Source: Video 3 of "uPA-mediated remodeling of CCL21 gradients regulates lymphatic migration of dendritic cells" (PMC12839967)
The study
The authors work with mice, mouse skin and cultured cells to ask how the protease plasmin, made from its precursor plasminogen (plg), affects CCL21 and the migration of dendritic cells via lymphatic vessels.

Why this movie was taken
It belongs to a 3D collagen migration assay. Wild-type mouse bone marrow-derived dendritic cells, matured with LPS and stained with CellTracker Green (green, whole cell), are embedded in a collagen gel in a channel between two reservoirs. Printed labels mark the source sides: CCL21 at the top, CCL21+plg at the bottom. In the text, such stimuli are supernatants of cultured mouse lymphatic endothelial cells given CCL21 without or with plasminogen; the caption instead says recombinant human CCL21, and also mentions left and right, so the exact stimuli are unsure. Time-lapse fluorescence microscopy, one frame per 5 min, 41 frames (counter 0 to 40), 200 min in total. No scale is given.

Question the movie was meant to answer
How do the dendritic cells move in the gel between the two sources, and does their movement have any preferred direction?

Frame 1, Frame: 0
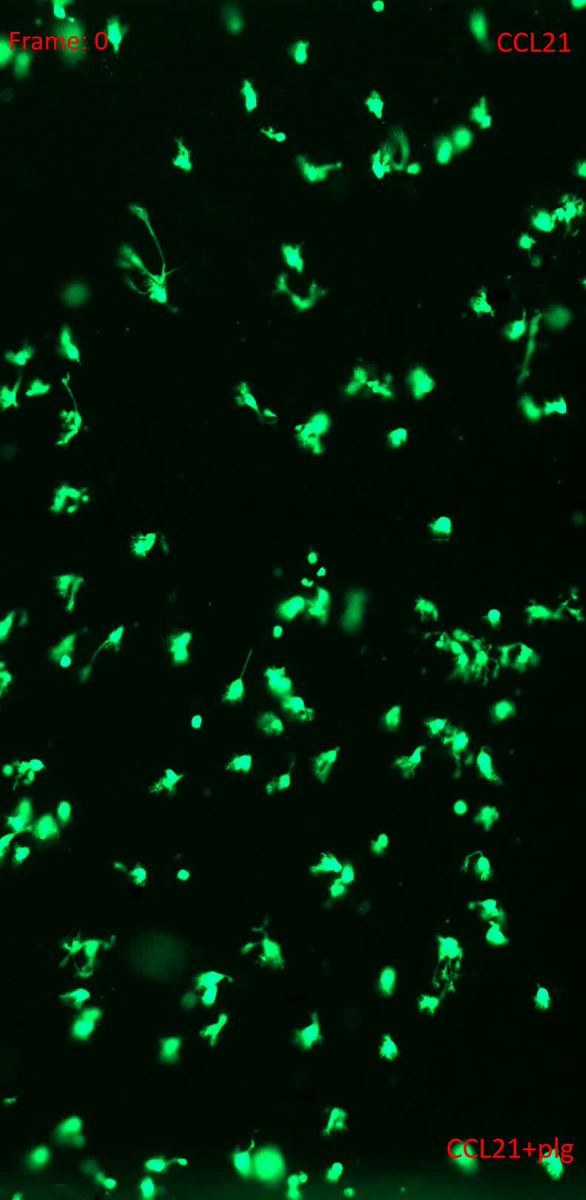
Mature dendritic cells sit in a collagen mesh between two CCL21 sources, and the test is which source, if either, guides them. In other work, LPS maturation raises the CCL21 receptor CCR7. Such cells then crawl in an amoeboid way through 3D collagen: actin polymerisation pushes protrusions into the pores, actomyosin contraction squeezes the body and nucleus through, and strong integrin adhesion is largely unnecessary. A CCR7 signal that is stronger on one side can bias which protrusion wins. CCL21's basic tail binds matrix, and plasmin can cleave it to a tailless, more potent form (PMC8558179). In collagen, full-length CCL21 makes a steep, short-range gradient, whereas a tailless form spreads farther and almost linearly (PMC9234131). If the plasminogen here has been activated, the plg side may therefore offer a farther-reaching cue.

At the start, the cells are spread through the whole gel, somewhat more densely in the half nearer the CCL21+plg source. Many are already polarised or branching: CellTracker fills ragged veils and forked processes, some threaded like fingers through probable collagen pores, and a few long thin extensions that could be fronts or trailing tails. Others are compact and round, perhaps resting, newly embedded or dying. Protrusions point both ways, so no common heading is evident, and a single time point cannot separate front from rear. The uneven density may simply reflect loading.

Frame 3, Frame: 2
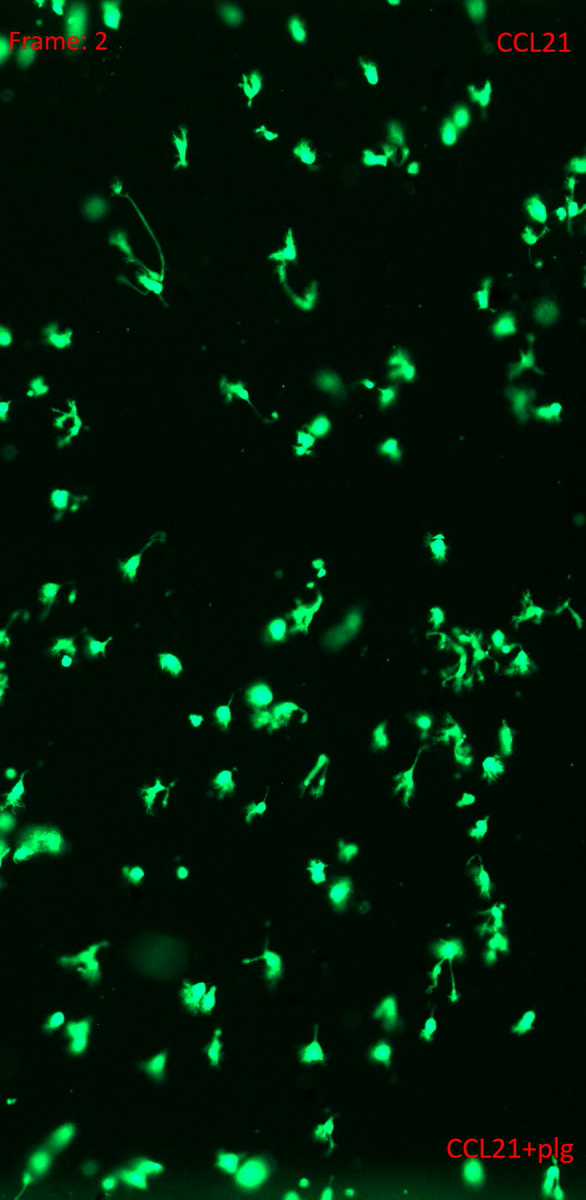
The dendritic cells are already migrating, remodelling their shape within minutes and shifting by about a body length in ten minutes, as expected for amoeboid crawling. Several round cells in the middle of the gel stay exactly where they were, so the others' displacement is active migration rather than gel drift.

Motion now identifies some front and rear ends. In mid-gel, one cell's thin process shortens on the CCL21 side while its body advances toward CCL21+plg, so this is a retracting tail, probably pulled in by actomyosin contraction. Two similar cells move the same way while trailing drawn-out tails. Elsewhere, a nearly stationary body extends a long, bulb-tipped process toward CCL21, perhaps exploring a pore before the nucleus follows, although overlapping cells could look alike.

The cells already split by position. Close to CCL21, every cell that clearly steps moves toward that source, while in the lower half nearly nine in ten clear steps point toward CCL21+plg. Cells around mid-gel mostly go that way too; only the rest of the CCL21 half is mixed. Random starts would hardly sort cells like this, so two opposing cues are likely, although spreading out from a crowded gel could look similar and ten minutes is short.

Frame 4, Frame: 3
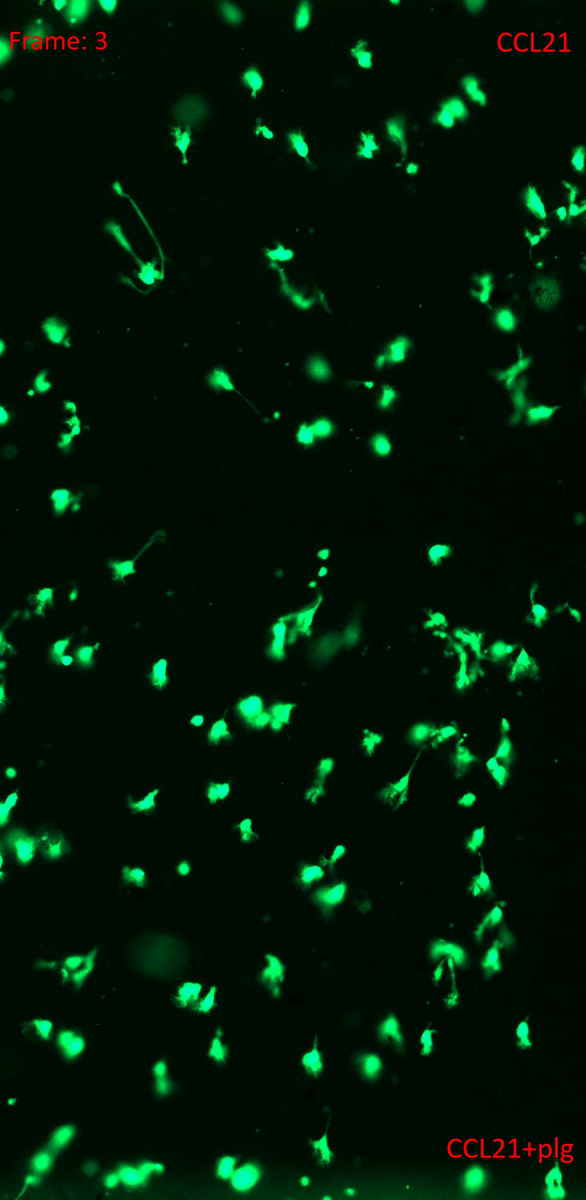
The dendritic cells keep sorting themselves by position: nearly all moving cells in the lower half step toward CCL21+plg, while those near CCL21 move toward that source. Continuing the split of the first ten minutes, this makes random starts still less likely and favours two opposing local cues, though spreading away from the crowded middle is not excluded.

Front and rear are clear in the best-resolved cells. In the lower half, one cell keeps its long tail attached behind while its body advances and its front fans into several fingers, as if actin-driven protrusions were testing different collagen pores. A neighbour that had two separate prongs now joins its rounded rear to a ragged front by a narrow neck, perhaps with the nucleus still to pass. Another has lost its tail as it moved, consistent with rear contraction. Above mid-gel, a cell advances toward CCL21, trailing its tail the opposite way.

The cell with the bulb-tipped process now also pushes its shorter branch toward CCL21, and its body shifts slightly that way, supporting the idea of exploratory fronts. Some small round cells remain still.

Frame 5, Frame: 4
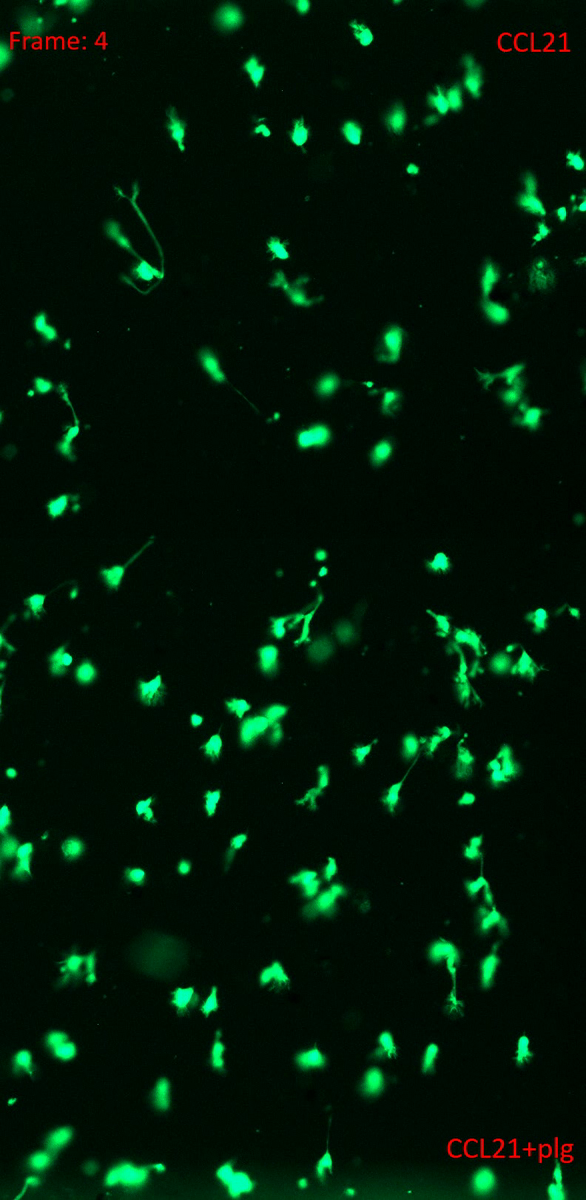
The dendritic cells continue to part toward their nearer source, which strengthens the case for opposing gradients. Most resolvable cells close to CCL21 advance toward it by roughly half a body length, while nearly all movers in the lower half advance toward CCL21+plg. Round cells stay fixed in both halves, so gel stretching cannot explain this. Mid-gel cells mostly join the CCL21+plg-bound group, and headings are mixed only farther into the CCL21 half. The divide between the two pulls therefore lies nearer CCL21 than the middle of the view.

Each moving cell carries its protrusions in front. Left of mid-gel, a compact cell spreads a fringe of fingers toward CCL21+plg, probably actin-driven probing of pores. Above mid-gel, a CCL21-bound body advances while its tail tip stays put, stretching the tail; front advance is outrunning rear release. Near CCL21+plg, another cell has lost its tail and rounded up, so its rear has probably retracted.

The bulb-tipped process forks while its body barely moves, further supporting exploration.

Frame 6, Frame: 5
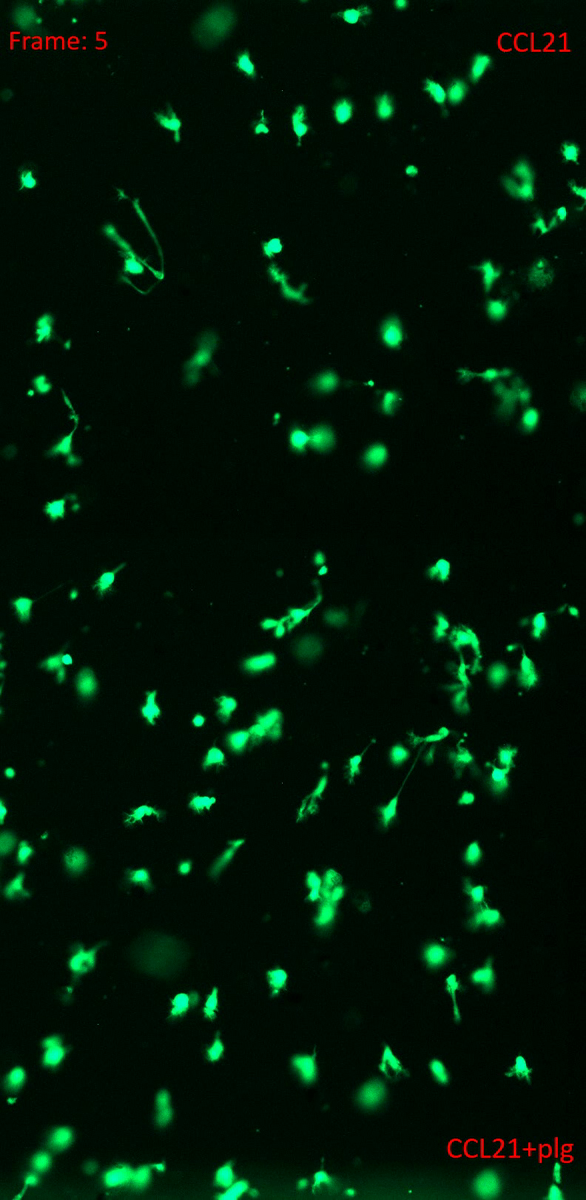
The dendritic cells continue to separate toward their nearer source, with the same headings as in every interval so far. Near CCL21 most resolvable cells step toward it, while near CCL21+plg almost all movers step that way, and most mid-gel cells go with them. Opposing cues still fit best. Not every cell is committed: two compact ones shift mainly sideways, one broadening its fingered front across the axis.

Fronts are refined as cells advance. The fringed cell left of mid-gel gathers its fan into a narrower front as its body moves toward CCL21+plg, probably by keeping some protrusions and withdrawing others. Rear release varies: one lower-half cell stretches its anchored tail further, whereas a left-side cell shortens its tail, consistent with actomyosin contraction.

The bulb-tipped cell largely loses one arm of its fork and shifts its body by about half a body length toward the shorter branch, so that branch may be winning. A body and ragged process near CCL21+plg that looked joined are now separate; they were probably two overlapping cells.

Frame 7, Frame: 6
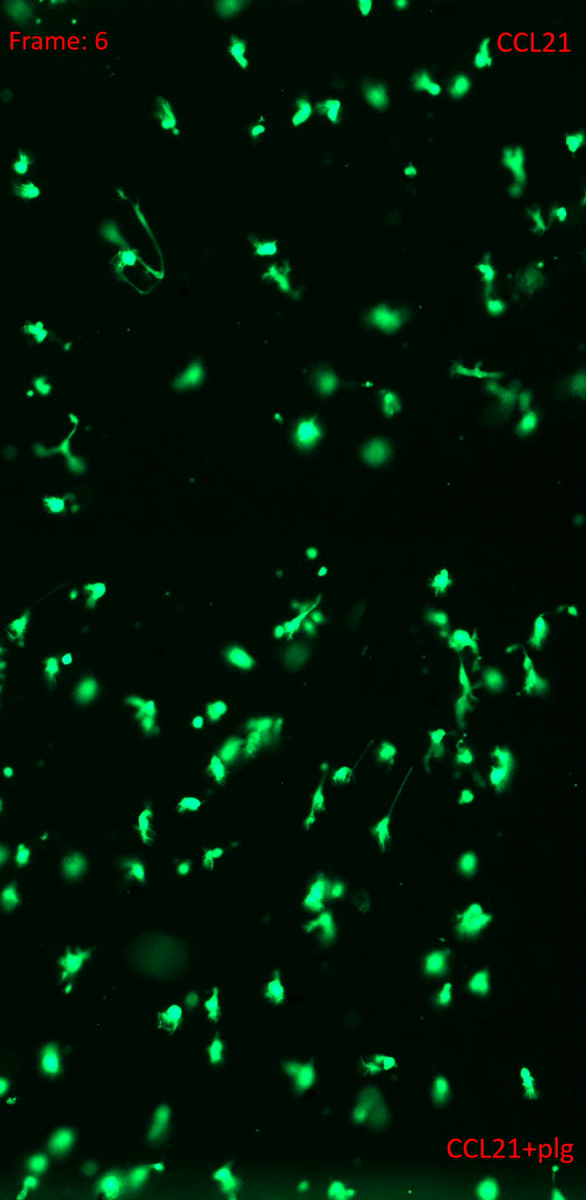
The dendritic cells keep migrating toward their nearer source. This interval also shows rear release at different stages. In the lower half, the cell with the longest tail has freed its tip: tip and body both move toward CCL21+plg, and the slightly shorter tail follows behind a more pointed front. Actomyosin contraction probably overcame whatever held the tip, perhaps entanglement or weak adhesion in the collagen. Its neighbour is at the earlier stage: the tip stays fixed while the body advances obliquely, stretching the tail and curling its fingered front. A third cell, anchored by a small rear knob, draws its ragged fan into a narrower front as its body moves forward.

Most cells near CCL21 step toward it again, and most mid-gel cells step toward CCL21+plg. Only the lower part of the CCL21 half shows no shared heading, consistent with opposing cues that weaken or balance there rather than at mid-gel. The bulb-tipped cell's shorter branch looks thicker as its body edges that way, possibly receiving cytoplasm, although the branch is now out of focus.

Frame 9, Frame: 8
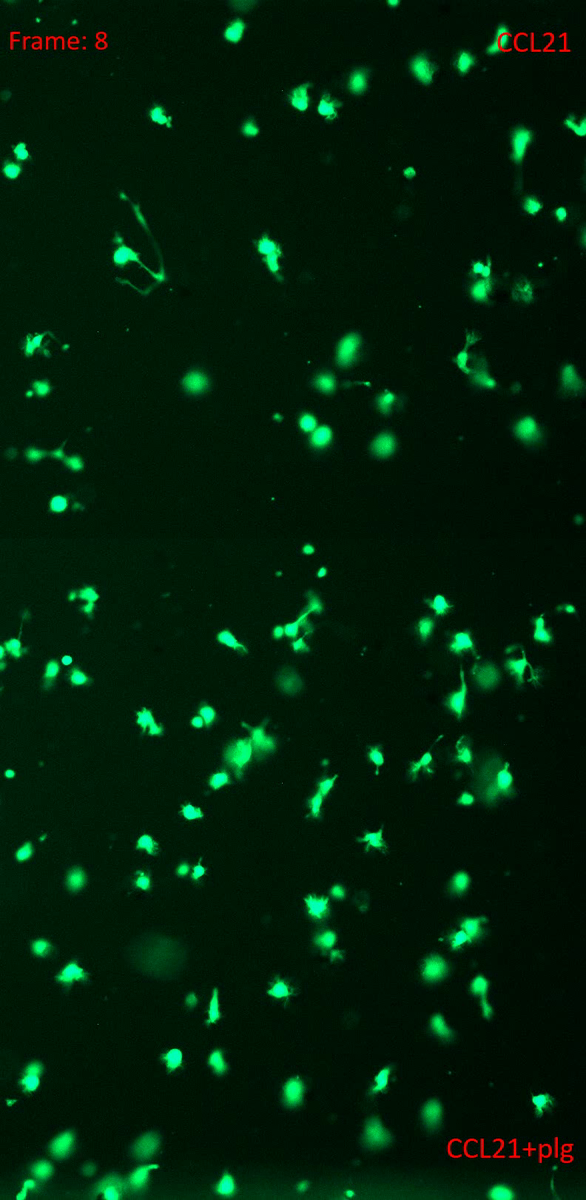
The dendritic cells keep advancing toward their nearer source while several reset their polarity after releasing the rear. The long-tailed lower-half cell withdraws most of its tail within five minutes, then spreads short protrusions in several directions and advances little. It has probably lost a dominant front for now and is sampling pores again. Its neighbour also releases its tail, and as it comes forward meets the cell ahead. Farther aside, a stretched cell gathers into a compact body nearer CCL21+plg with a tail behind, consistent with rear contraction.

Near CCL21, several cells again step toward it, one drawing out a thin tail. Mid-gel cells still mostly head for CCL21+plg, and headings are evenly mixed only in the lower part of the CCL21 half.

The body with the bulb-tipped process no longer shows its shorter branch and now barely moves. Since the start, however, it has come about two body lengths toward CCL21 along that branch's line, while the bend of the long process stayed put. Only a thin strand still joins them, so the long process may belong to a second cell.

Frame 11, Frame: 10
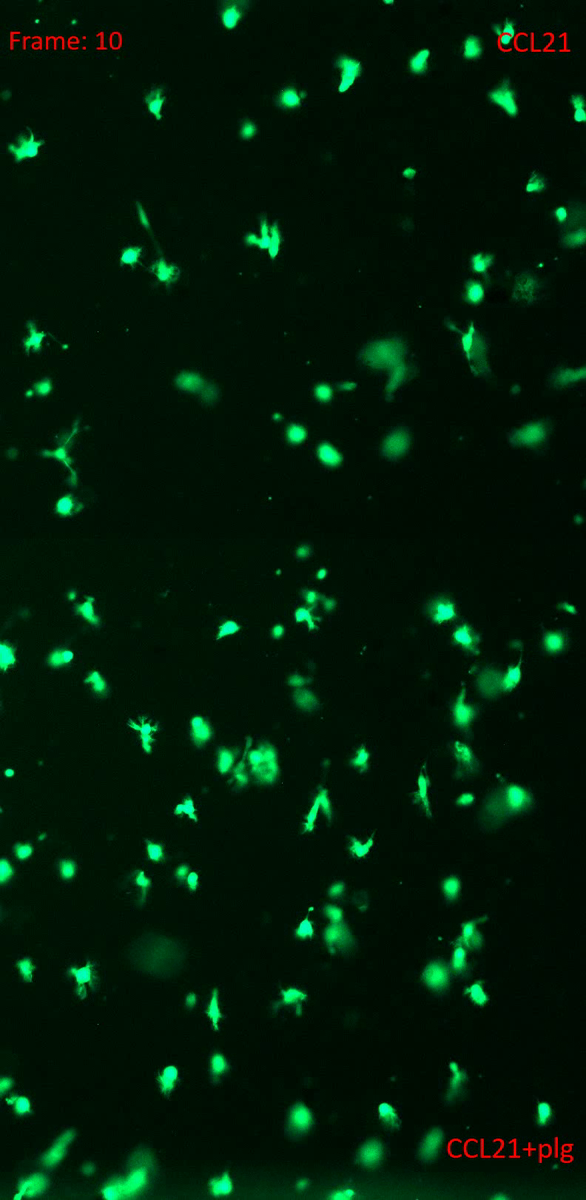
The dendritic cells still advance toward their nearer source, and several that had lost a clear front have repolarised. In the lower half, a spiky cell becomes compact and moves toward CCL21+plg with a thin, knob-tipped tail behind, so one protrusion side has probably won. A neighbour swaps an oblique fan for a single straight front along its path, while another spiky cell drifts sideways. A tailed cell nearby shortens its tail as its body advances, consistent with rear contraction.

Near CCL21, nearly all clear steps lead toward it; the fastest cell covers about two body lengths in ten minutes and draws in its tail. Round cells remain fixed.

In the CCL21 half, cytoplasm gathers at the bend of a long hairpin-shaped process, leaving two separate bodies of similar size. They were probably two overlapping cells, one of which was stretched around an obstacle, though fragmentation of one cell is possible. In the lower part of this half, steps toward and away from CCL21 are about equal.

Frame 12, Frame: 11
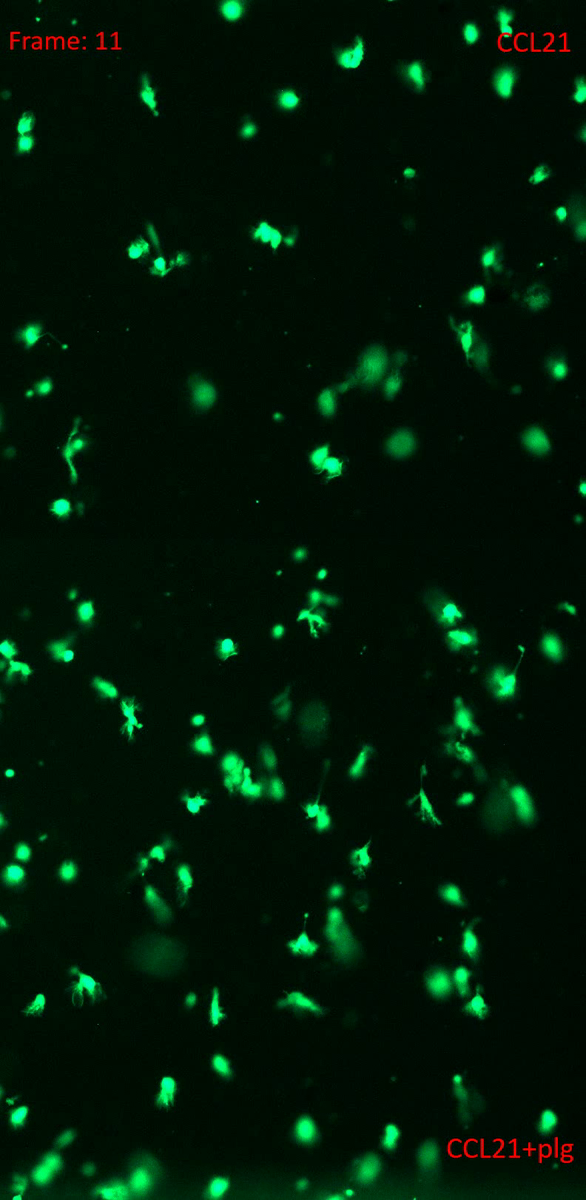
The dendritic cells continue to separate toward their nearer source, with fronts broadening as tails stay anchored. In the lower half, the cell with the knob-tipped tail advances toward CCL21+plg while its knob moves far less, so the tail lengthens and the front spreads into a wide fan; actin-driven protrusion is probably outpacing rear release. A stretched cell farther aside moves the same way, forking its front while trailing a thin tail. Near CCL21, several cells again step toward it.

Other cells are still choosing a direction. The spiky lower-half cell carries fingers at both ends and shifts sideways and slightly back, so no front has won. In the CCL21 half, a branched cell draws its body into the line of its two long limbs and loses its side arm, while another shortens its long process toward CCL21 by about half without a matching advance. That process was probably exploratory. Just on the CCL21 side of mid-gel, one cell seems to move away from CCL21 and touch a neighbour; headings remain mixed in this part of the gel.

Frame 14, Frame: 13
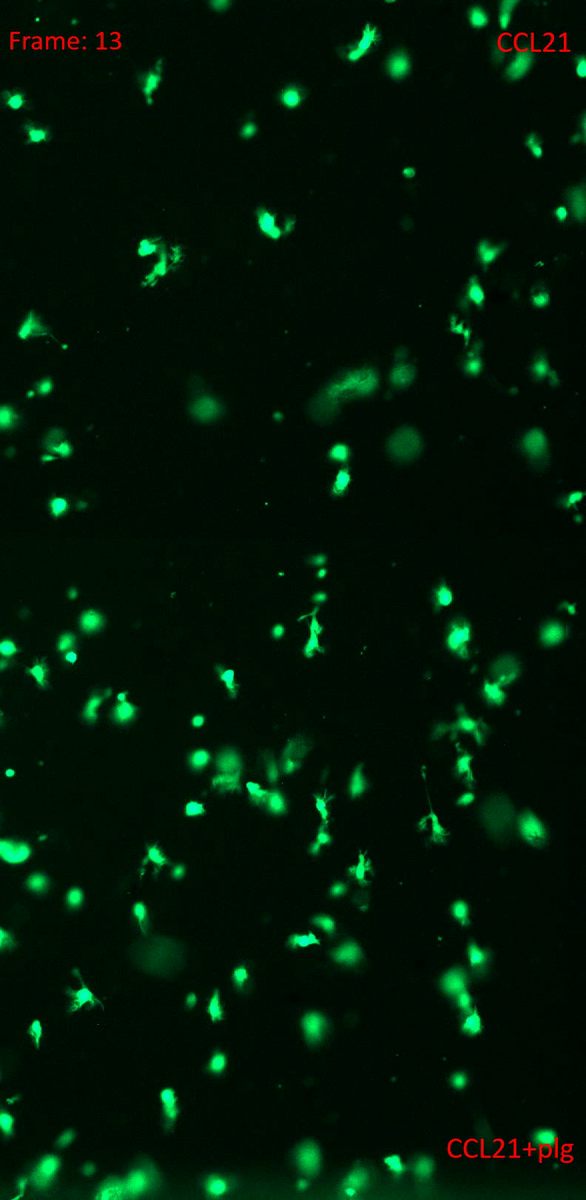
The dendritic cells continue to advance toward their nearer source, and several show that losing a tail does not always carry the body forward. In the lower half, the knob-tipped cell withdraws its tail within five minutes but stays almost in place, then lengthens sideways. Its broad fan probably failed to stabilise as a leading edge. Nearby, a cell whose tail tip stays fixed keeps moving toward CCL21+plg, stretching its tail to a thin strand behind a fingered front. Just below mid-gel, a fanned cell draws out along the same heading, leaving forked processes behind.

Near CCL21, several cells again step toward it. One first spreads side protrusions, then lengthens toward the source, as if one direction had won. The two-limbed cell pulls in its limbs and becomes compact, so that elongated shape was temporary.

Mid-gel, two touching cells separate, one moving toward CCL21+plg, so their contact was brief.

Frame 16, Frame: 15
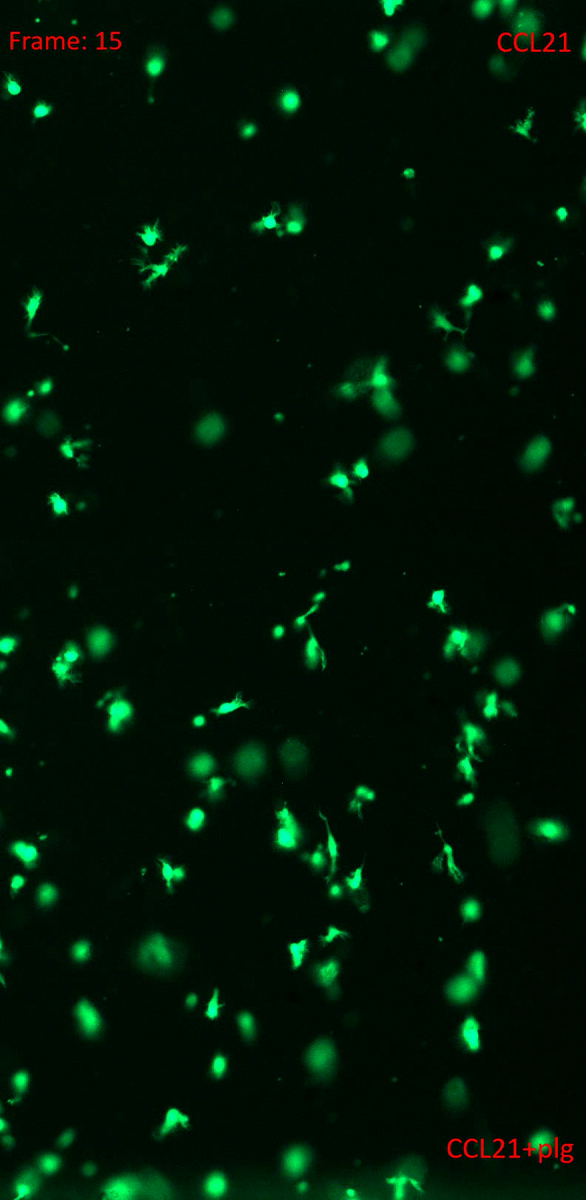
The dendritic cells continue to part toward their nearer source, and both groups move the same way: front advances first, rear follows later. In the lower half, the cell with the thread-like tail pulls in most of it within five minutes, then pushes long fingers toward CCL21+plg as its body moves on. Here, unlike in the knob-tipped cell, release is followed by advance, perhaps because a front was already established. The fanned cell below mid-gel narrows its forked front and stretches a tail behind.

Near CCL21, two bodies advance while their tail tips stay almost fixed, and a faster cell reaches the edge of view. A compact cell there separates from a branched neighbour that stays put.

The knob-tipped cell, still spiky, swings its long axis from across the gel to along it and edges toward CCL21+plg by about half a body length, so it has probably repolarised. Mid-gel cells remain less committed: one turns sideways, and another comes alongside its neighbour.

